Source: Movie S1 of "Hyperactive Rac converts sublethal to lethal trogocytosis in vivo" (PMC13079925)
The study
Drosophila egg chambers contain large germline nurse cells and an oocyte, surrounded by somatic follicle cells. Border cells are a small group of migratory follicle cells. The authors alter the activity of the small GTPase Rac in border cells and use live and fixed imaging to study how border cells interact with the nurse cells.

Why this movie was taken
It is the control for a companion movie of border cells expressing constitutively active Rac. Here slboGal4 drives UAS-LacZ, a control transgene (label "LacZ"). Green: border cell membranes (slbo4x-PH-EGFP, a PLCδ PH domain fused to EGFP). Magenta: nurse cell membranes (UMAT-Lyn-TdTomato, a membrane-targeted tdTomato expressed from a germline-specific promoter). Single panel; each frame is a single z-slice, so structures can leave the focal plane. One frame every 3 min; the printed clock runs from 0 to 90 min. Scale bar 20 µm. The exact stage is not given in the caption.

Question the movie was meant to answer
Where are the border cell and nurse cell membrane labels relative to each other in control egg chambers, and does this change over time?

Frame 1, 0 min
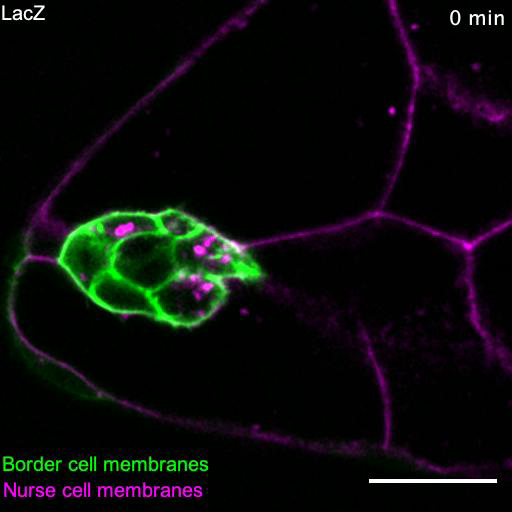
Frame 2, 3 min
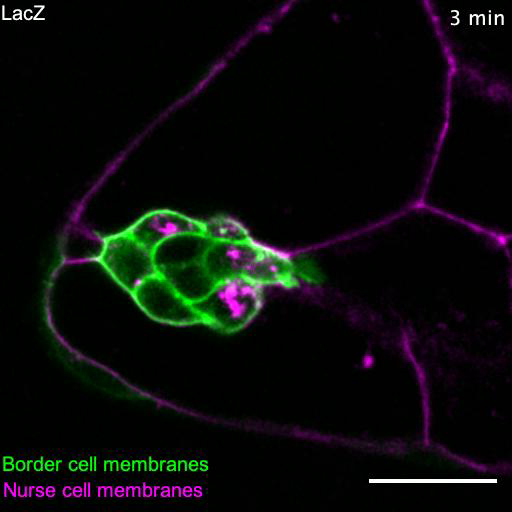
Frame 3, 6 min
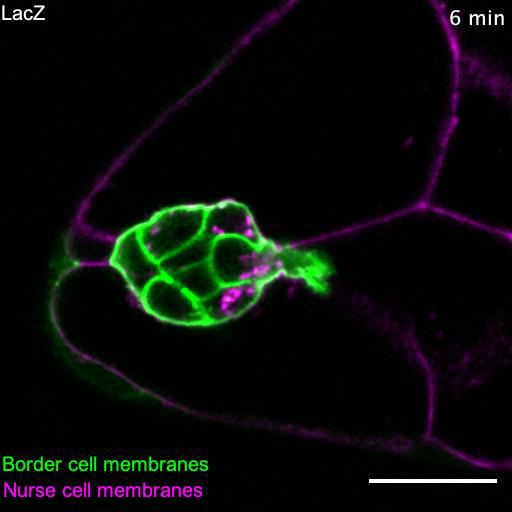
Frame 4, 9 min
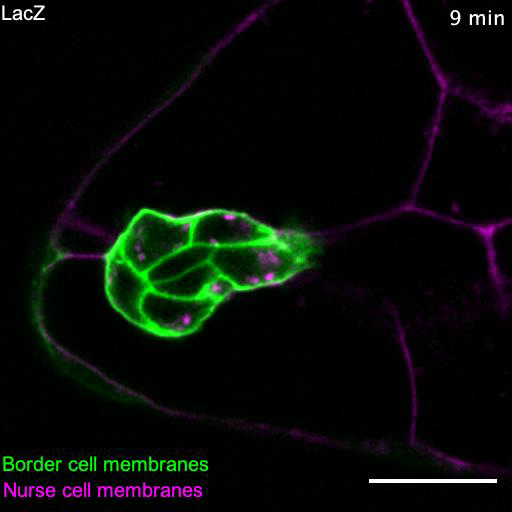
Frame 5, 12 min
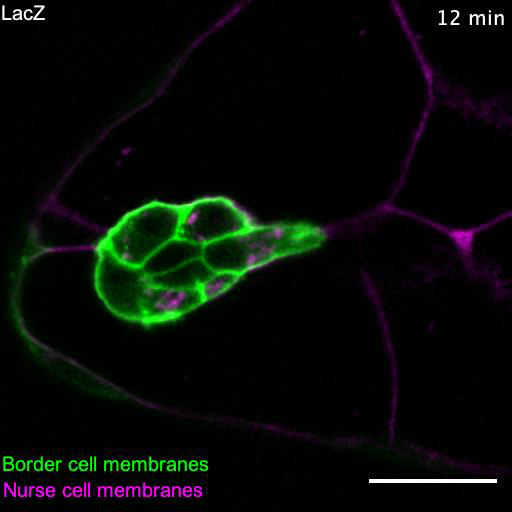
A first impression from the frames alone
Germline-made membrane bodies lie inside control border cells throughout migration. Seen: discrete Lyn-TdTomato bodies lie within outer border cell outlines in every part of the movie, change shape, and in the leader travel forward with the cell at 6-27 min. Nurse cell cytoplasm shows only rare isolated puncta. Known: only the germline makes this marker. Inference: border cells with normal Rac routinely take up nurse cell membrane by nibbling, engulfment or vesicle uptake, while the nurse cells stay intact. This would be ordinary behaviour of migrating cells in living tissue that active Rac might then amplify. Nurse cell folds in a single slice remain an alternative.

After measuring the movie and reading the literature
Normal border cells carry nurse cell membrane bits
In this movie of one normal fly border cell cluster, small pieces of membrane made by neighbouring nurse cells are seen inside the outer cells in all 31 frames, and this is the paper's own headline control result.

First, what cannot be tested here: no movie shows a bite closing, no z-stack shows the bodies are closed off, and no movie removes Rac or Draper. Uptake as such is well supported; its mechanism rests on the paper's own stills.

Border cells are a small cluster of follicle cells that push between giant germline nurse cells. The magenta membrane marker is made only in the germline, yet magenta bodies sit inside the green outlines of this control cluster.

The observation holds for the one cluster filmed. Bodies more than 1.5 µm inside its edge are detected in 31 of 31 frames, at 26 per 1000 µm² against 0.1 outside. This uses a threshold that follows the fading of the dye; at a fixed threshold frames 23 and 30 are empty, and the apparent loss of bodies follows the fading of nurse membrane from 55 to 8 grey levels, so it says nothing about digestion. Of outer cell sections 128 of 196 hold a body; of enclosed sections 9 of 90, with some sections wrongly assigned. Magenta relative to green is about threefold or more weaker at junctions between border cells than at the cluster's edge, which argues against bleed-through and against border cells making the marker. From 15 to 27 min bright bodies in the leader advance with its front, but earlier they do not advance steadily and no single body could be followed with confidence.

Another control, Movie S5, shows spots within the cluster in 35 of 35 frames, though in a projection and with milder contrast. Movie S2, with active Rac, shows larger, ring-like bodies by eye, some in neighbouring follicle cells. Movie S3 is inconclusive: 15 of 22 frames. Movie S14 shows acidic compartments in control border cells, without the nurse marker.

The best explanation is sublethal trogocytosis, nibbling of living cells. I give uptake 0.9 and bites as the main route 0.75. Folds cut by the slice may explain bodies near the edge, and shed vesicles are not excluded. The paper's plots supply the genetics: fragments are larger at stage 9 than at stage 8, smaller with dominant-negative Rac or without Draper, and larger with active Rac.

This is not new. It is the first result of the source paper, PMC13079925, stated in its abstract, Fig. 1, the sentence citing this movie and the movie's caption. Only the outer versus enclosed count is left, a minor detail from one cluster that contact-dependent nibbling predicts.

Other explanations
1) Open nurse cell folds or fingers cut by one slice: may account for edge bodies, especially at the crowded front in frames 1-3, and fits the edge bias; weaker for compact bodies several µm inside. As the whole story 0.07. 2) Nurse-derived vesicles or shed marker endocytosed rather than bites: not separated by this movie; drpr and Rac dependence favours engulfment but does not exclude it (about 0.15 as main route). 3) EGFP bleed-through: against it, edge and junction magenta/green ratios differ about threefold or more; <0.01. 4) Lyn-TdTomato made in border cells: would label border-border junctions, which are weak; <0.02. 5) Autofluorescent lysosomes: the paper's RacT17N and drpr differences argue against; 0.03.

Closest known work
PMC13079925 (source; opened) is the nearest paper opened: same movie, marker, cells and interpretation, and it adds Rac and Draper dependence. Left as new: nothing of substance, only the outer versus enclosed section count. PMC13143007 (commentary) and PMC12707272 (preprint), both named in the source: tried, not in the open collection. PMC6781437 (Gulp1, Eph/ephrin trogocytosis in development; abstract only, not opened): same kind of event, other cells and receptor. PMC5964317 (microglia presynaptic trogocytosis; abstract only, not opened): same kind, professional phagocyte. The source's ref 15 was not found.

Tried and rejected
First segmentation: threshold proportional to the fading membrane counted compression noise in late frames (46 at frame 21); counts rejected. Nurse cytoplasm count of zero in a check invalid, because the mask removed visible puncta; replaced by a check. Decline in body area as digestion: rejected, nurse membrane fades in parallel. 'Central cells empty' (my first wording): narrowed to 9 of 90 sections after a check. Tracking one leader body: not achieved. S3 as a clear repeat: not accepted.

